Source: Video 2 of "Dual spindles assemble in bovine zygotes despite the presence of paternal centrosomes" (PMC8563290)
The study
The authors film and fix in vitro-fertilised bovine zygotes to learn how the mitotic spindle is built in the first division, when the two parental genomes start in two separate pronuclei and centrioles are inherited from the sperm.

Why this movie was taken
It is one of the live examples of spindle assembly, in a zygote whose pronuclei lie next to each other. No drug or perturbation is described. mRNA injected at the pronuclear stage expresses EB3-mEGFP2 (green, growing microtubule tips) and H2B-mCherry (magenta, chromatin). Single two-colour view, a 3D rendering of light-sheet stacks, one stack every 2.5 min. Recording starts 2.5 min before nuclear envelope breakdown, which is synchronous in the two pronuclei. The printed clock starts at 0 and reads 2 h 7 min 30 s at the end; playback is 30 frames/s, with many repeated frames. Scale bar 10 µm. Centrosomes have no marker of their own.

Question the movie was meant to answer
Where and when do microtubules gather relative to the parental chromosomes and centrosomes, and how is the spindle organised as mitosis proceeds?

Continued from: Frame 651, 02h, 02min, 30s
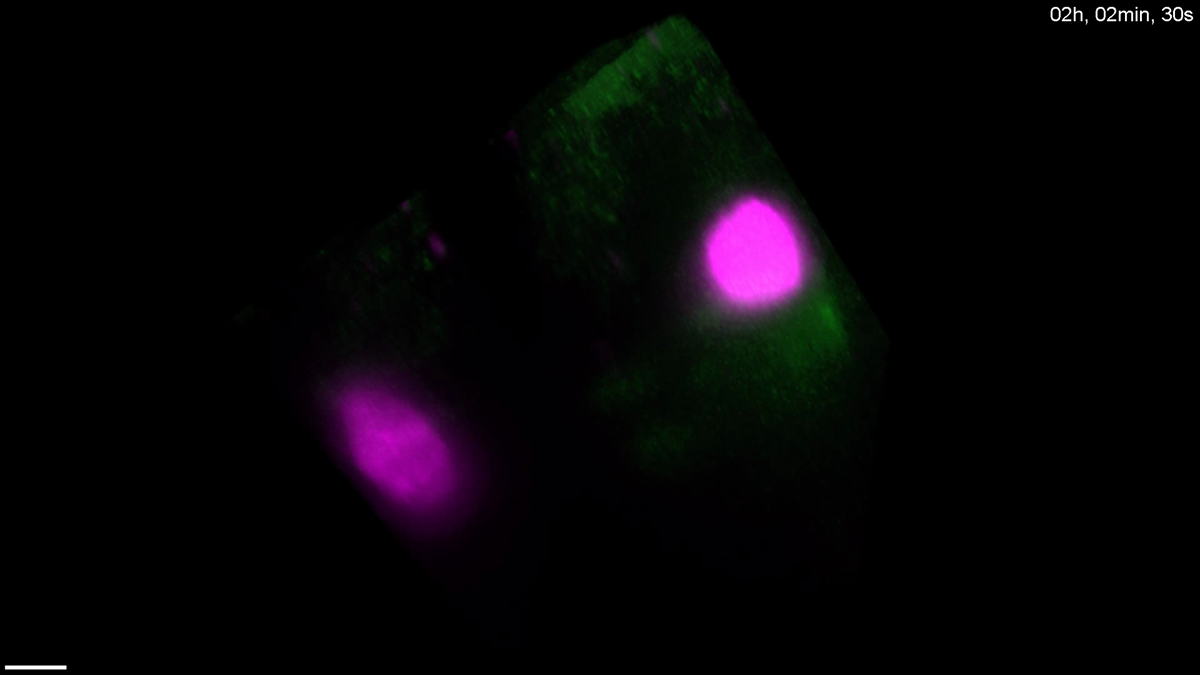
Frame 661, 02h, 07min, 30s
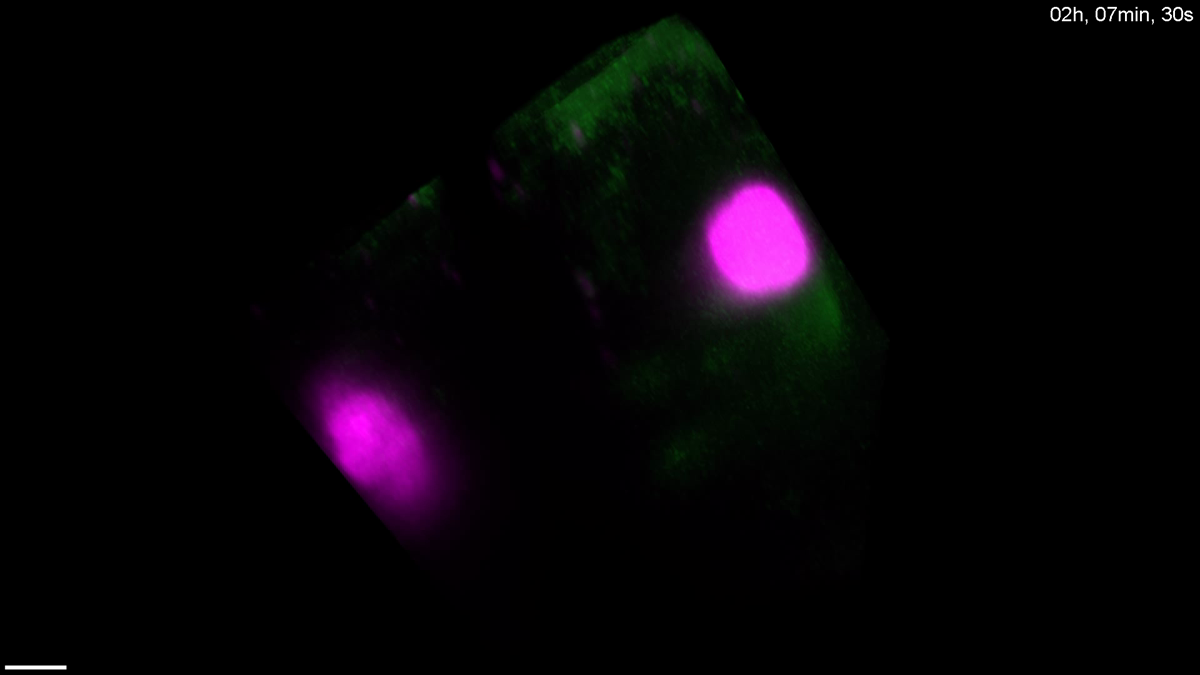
The zygote has probably become two cells, each with a single re-forming nucleus, and the nuclei are still settling outward. The H2B masses separate from about 68 to 72 µm in 5 min, with the dimmer one travelling farther. With little EB3 between them, cell rounding or cortical and aster pulling seems likelier than spindle elongation. The dark gap persists but narrows at its outer end, perhaps as the daughters begin pressing together, though no membrane is marked and abscission cannot be judged.

The dimmer mass brightens again, so its earlier dimming was mainly a depth or light effect, not decondensation; its shape is now cut off by the volume's edge. Faint specks line the gap, probably granules near the cell surface, though tiny chromatin fragments cannot be excluded.

Here, unequal arrays around the two genomes fused into one bipolar spindle before anaphase and yielded two chromatin masses. Chromosome balance and parental mixing remain unknown.

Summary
In this bovine zygote, centrosomes and chromatin probably cooperate to build one spindle from two separate genomes. At 0 min, EB3 was concentrated just outside one pronucleus, with a fainter second site at its edge. After both envelopes broke down at 2.5 min, two foci flanked that genome and grew into a bipolar array by 12.5 min. In the other genome, a diffuse EB3 fill fell by 7.5 min, then EB3 rose on the chromosomes, without clear poles, and more than doubled between 12.5 and 20 min. The arrays bridged at about 20–22.5 min, and the second genome had largely joined near the spindle equator by 30 min, with the last pale chromatin reaching the plate by about 42.5 min. The common plate then tightened until about 1 h 10 min, with one pole tapered and the other broad.

Sister chromatids had separated by 1 h 12.5 min, as two sets along one axis. They moved about 27 µm apart by 1 h 20 min, while EB3 persisted between them and then faded. From about 1 h 42.5 min the masses separated faster and rounded up. A probable furrow opened from one side at 1 h 52.5 min, and separation reached about 72 µm at 2 h 7.5 min. Two cells had probably formed.

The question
The movie answers partly. Microtubules gathered first beside one pronucleus (0 min), then between two poles around its chromosomes (5–12.5 min), and around the second genome without clear poles (10–20 min). The arrays fused between 20 and 30 min, before anaphase. The rotation at 20 min shows the genomes were distinct, and the one at 55 min shows a single plate and bipolar array. The split by 1 h 12.5 min confirms shared segregation. Thus two unequal arrays became one spindle here. Other work reports a spindle around each genome in bovine zygotes, fusing in early metaphase (PMC9528162); the delayed, local rise of EB3 fits that, although bipolarity of the second array is not visible. Centrosome and chromatin contributions remain inferred, because centrosomes are unmarked. Parental identity and mixing within the plate are unresolved, and this is one zygote.

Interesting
1. The established spindle first moved as a unit toward the second genome (about 4 µm, 17.5–20 min). Then one pole swung about 5 µm toward it while the other barely moved, and the swinging side became the broad pole. Bridging microtubules and dynein could pull them together. I am fairly sure of the movement but unsure of the cause. Inhibiting dynein or cutting the bridge with a laser would test it.

2. Pale chromatin trailed from one set at 1 h 20 min and was later recovered. It could be long arms or merotelic laggards, the latter an aneuploidy risk. The trailing is clear; its cause is not. Live kinetochore labelling, then single-cell sequencing of both daughters, would distinguish these.

3. Separation rose from about 34 to 72 µm after midzone EB3 had mostly faded, beginning about 10 min before the probable furrow was visible. Aster pulling or cell reshaping may therefore position daughter nuclei more than midzone sliding. I am moderately confident, since stable microtubules carry little EB3. A membrane marker and tubulin label, with acute furrow inhibition or midzone cutting, would test it.

4. From about 1 h 32.5 min an EB3 focus lay off the chromatin axis, and it ended in the same daughter as the aster at the tapered pole. It might be a centrosome that came loose from the broad pole. The position is clear; the identity is a guess that a live centriole marker would settle.

